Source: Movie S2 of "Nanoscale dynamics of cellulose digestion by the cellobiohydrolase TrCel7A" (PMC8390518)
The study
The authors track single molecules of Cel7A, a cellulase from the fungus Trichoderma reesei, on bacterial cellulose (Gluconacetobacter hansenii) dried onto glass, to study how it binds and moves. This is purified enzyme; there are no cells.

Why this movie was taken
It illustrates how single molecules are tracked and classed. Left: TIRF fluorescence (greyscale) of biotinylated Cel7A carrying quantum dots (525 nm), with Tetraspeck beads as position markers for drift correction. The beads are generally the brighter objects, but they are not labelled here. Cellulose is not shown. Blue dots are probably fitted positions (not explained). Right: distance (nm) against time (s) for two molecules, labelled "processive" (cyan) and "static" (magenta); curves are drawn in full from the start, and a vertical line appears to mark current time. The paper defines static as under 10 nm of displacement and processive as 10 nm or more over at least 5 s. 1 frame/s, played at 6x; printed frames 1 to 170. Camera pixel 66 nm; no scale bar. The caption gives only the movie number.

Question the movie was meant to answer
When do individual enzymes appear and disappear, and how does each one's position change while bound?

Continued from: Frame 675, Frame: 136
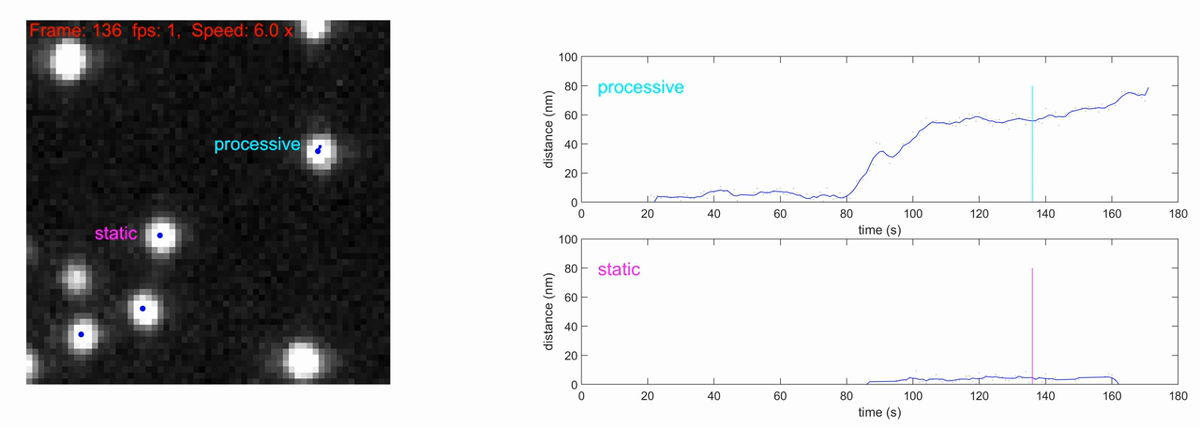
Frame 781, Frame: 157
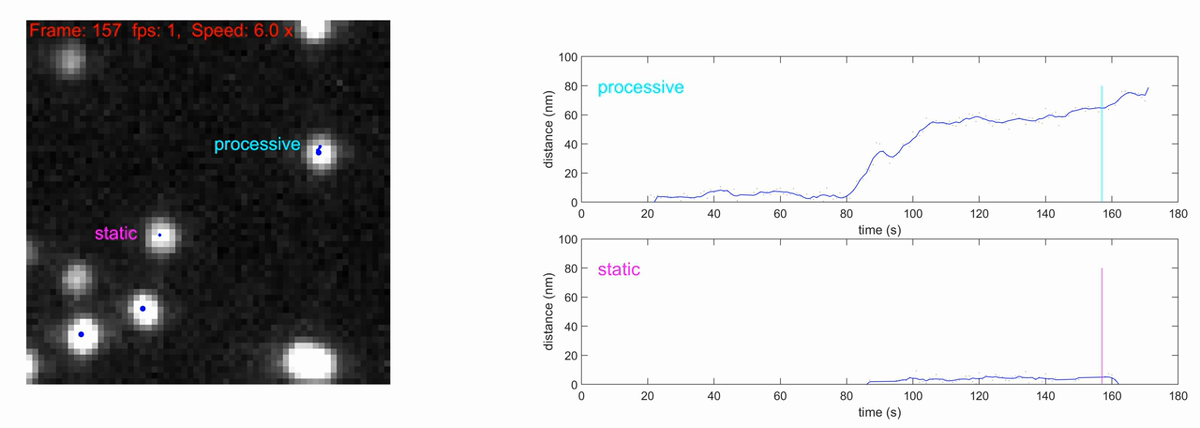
The processive Cel7A is edging forward again, far more slowly than in its main run. Its trace rises from about 56 nm to 60 nm by 142 s, dips slightly, then reaches about 64 nm by 150 s and holds near 65 nm at 157 s. A net gain of 9 nm in 21 s averages about 0.4 nm per second, against 2 to 3 earlier. It exceeds the 54 to 59 nm wobble of the stall, persists, and appears as a shift of several nanometres relative to neighbouring spots that hold still, so drift is an unlikely cause. A few productive cuts between pauses are plausible, and the enzyme probably has not fully cleared its obstacle.

The static Cel7A dims strongly at 146 s and recovers by 150 s, with its trace still near 4 to 5 nm, so it stayed bound through another blink. The isolated emitter that blinked at 124 s is dim again at 157 s, so release should not be inferred. The large saturated object widens again at 137 s but narrows briefly at 141 s, fitting overlapping emitters that blink better than a single new landing.

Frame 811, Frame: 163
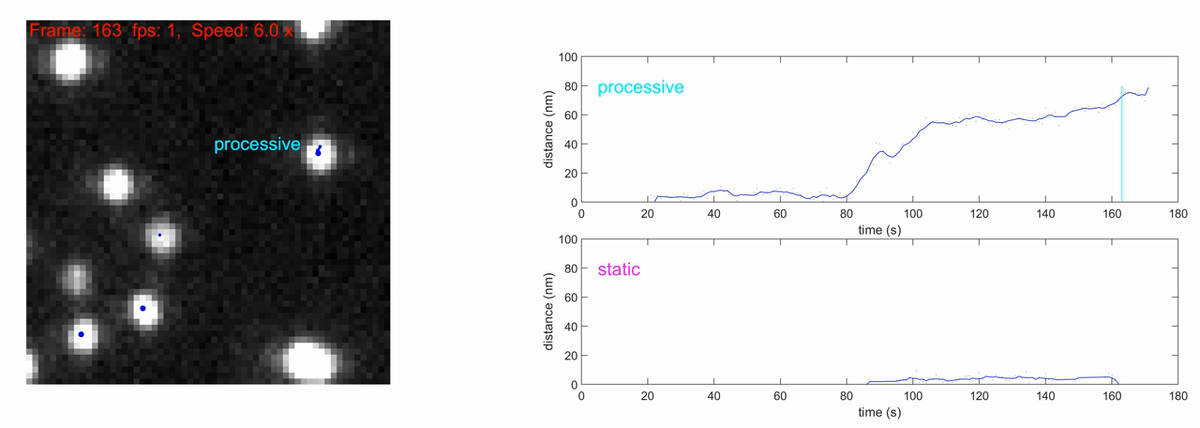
A labelled Cel7A has probably just been captured from solution, about 770 nm from the static molecule. That surface is dark through 161 s, shows faint signal at 162 s and is saturated at 163 s. The faint first frame fits arrival late in an exposure, although a bound dot leaving a dark state, or a free dot sticking, would look similar. The gap is far too wide for either tracked enzyme to have crossed by cutting.

The static enzyme has not visibly left. Its label disappears and its trace ends near 162 s, yet its spot remains in place and only dims slightly at 163 s. The trace therefore ends when the dot becomes too dim to fit well, not at release.

The processive Cel7A speeds up, moving from about 65 to 73 nm in six seconds, just over 1 nm per second. This sustained gain strengthens the case that it is cutting past its obstacle. The isolated emitter nearly vanishes at 158 s but is saturated at 159 s, another blink.

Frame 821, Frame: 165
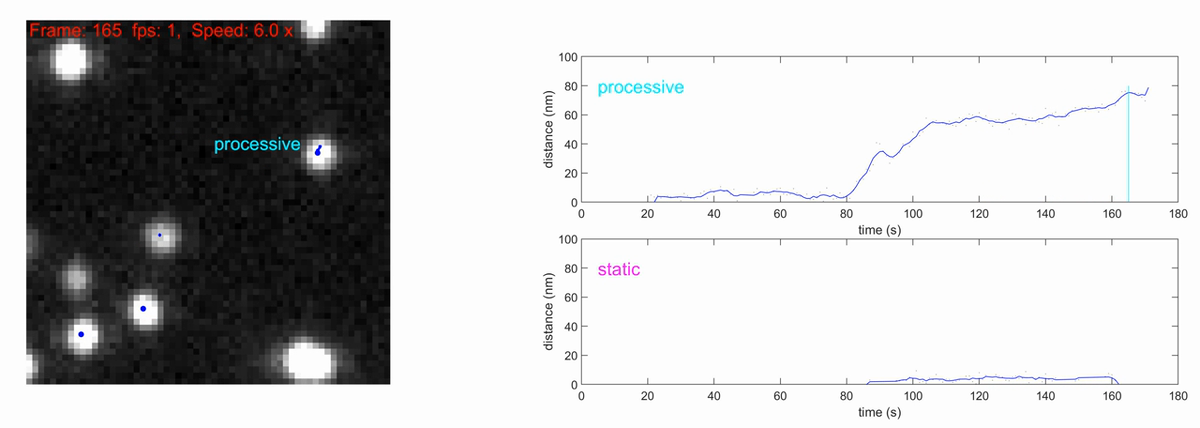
The Cel7A that seemed to be captured at 163 s probably made only a brief visit. Its spot is saturated at 163 s, absent at 164 s and still absent at 165 s. With only weak signal at 162 s, it was probably bright for little more than one second. No residual glow marks the site, unlike several of the earlier blinks, and the surface was dark in every earlier second, which favours landing and release. A mostly dark bound dot, or a free dot touching down, remains possible. If it was an enzyme, it probably left before threading a chain securely, so calling it captured implied more stable binding than this shows. The visit is too short to meet the study's processive criterion.

The processive Cel7A stays bound as its trace rises from about 73 to 75 nm. This continues the recent advance, but alone is no larger than earlier wobble. The static molecule dims again in place at 165 s, so it has not visibly left.

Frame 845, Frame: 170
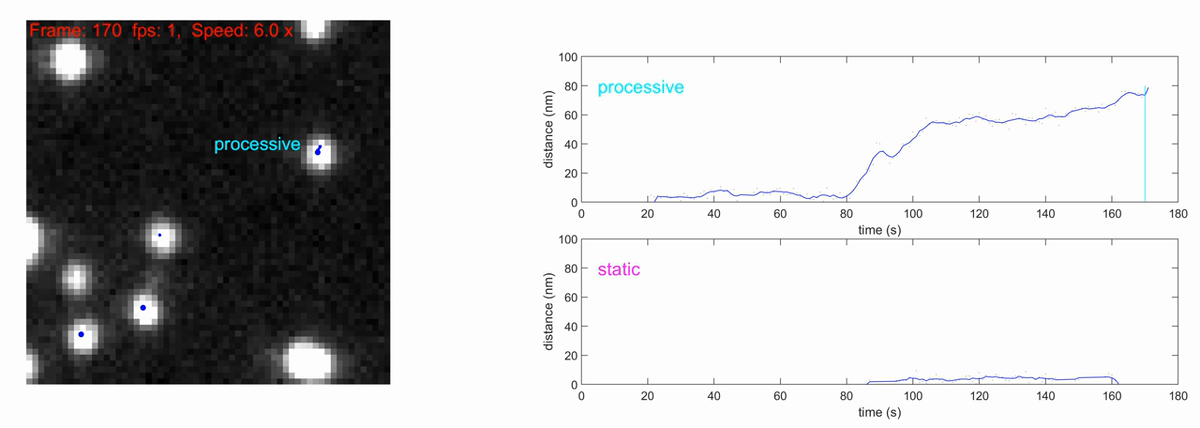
The processive Cel7A has paused again and is still bound when the movie ends. Its trace slips from about 75 to 74 nm, no more than earlier wobble, and the last rise toward 79 nm rests on too few points to count as a run. Over about 148 s of tracking it has gained roughly 70 nm, mostly in one fast burst and one slower advance, with more time spent stalled than moving. Starting to move and getting past obstacles probably limit it more than each cut does. Because its spot appeared on dark surface at 9 s and has not gone since, it has probably been bound for at least 161 s.

The static molecule brightens in place by 167 s, so its binding also outlasts the recording. An emitter at the field edge goes from faint to saturated between 165 and 167 s. Faint signal reappears at 169 s between the static molecule and its nearest marked neighbour, at the site that was lit at 1 s and went dark at 120 s. The edge emitter could be a dot recovering or an enzyme landing; the second, returning to a used site, is more likely a dot recovering.

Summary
Cel7A is held on cellulose by its binding module, its catalytic tunnel or both. From other work, it advances about 1 nm per cellobiose cut. Here the dot-labelled enzymes mostly stayed bound and moved little. The processive molecule appeared on dark surface at 9 s, was tracked from about 22 s, then wobbled below 10 nm until about 80 s. It ran to about 55 nm by 106 s, at 2 to 3 nm per second with a brief hesitation near 94 s. It stalled until about 136 s, crept forward, sped up to roughly 1 nm per second after 157 s, and paused near 74 nm at the end. Its spot moved by matching amounts relative to neighbours that held still, so this travel is not stage drift. Probably it threaded a chain or passed a block near 80 s, then met obstacles. The static molecule, first seen at about 11 s and still there at 170 s, stayed within about 5 nm while tracked from 87 to 162 s. Several emitters darkened and returned in place, most likely through dot blinking; they include saturated and marked spots, so none of these can be assumed to be a bead. The movie shows position, not cutting.

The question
Partly answered. Position while bound is clear for the two plotted molecules: one travelled about 70 nm in bursts (85, 100, 121, 157 and 170 s), while the other stayed within about 5 nm (100 to 157 s). Arrival and departure are less clear. The best landing candidates are the processive molecule at 9 s, the static one at about 11 s, one at 33 s that was lost at 86 s, one at the field edge at 103 to 104 s, and a visit of little more than one second at 162 to 163 s. Blinking mimics both events: the 33 s arrival itself went dark at 43 s and returned at 44 s, and another emitter was lost at 124 s and back at 125 s. Each plotted trace begins and ends with how well the dot could be fitted, not with landing and release. Both molecules remained at 170 s, so their bound times, about 160 s or more, are only minimum values.

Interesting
First, the processive enzyme spent about 58 tracked seconds stationary before running. Had recording stopped at 80 s, it would have looked static, so the two classes may be states of one enzyme; the same kind of tracking elsewhere describes reversible switching between static binding and movement (PMC10799419). The switch is clear, but it is one molecule and its cause is a guess. Its spot also shifted about 30 nm between 18 and 22 s, before tracking, which may be an earlier short advance or two overlapping dots. Longer recordings, with tunnel-entrance mutants or enzyme lacking its binding module, could separate slow threading from blockage.

Second, it advanced at different speeds, fast before the long stall and slower afterwards. It may have been peeling a more tightly packed chain. Confidence in the slowing is moderate, since still neighbours argue against drift; confidence in the cause is low. Comparing runs on amorphous and crystalline cellulose would test this.

Third, one emitter stayed little more than one second near 163 s, possibly an enzyme that left before threading. Confidence is low. Non-blinking dyes, free-dot controls and faster imaging could test this, alongside catalytically dead enzyme and isolated binding module.

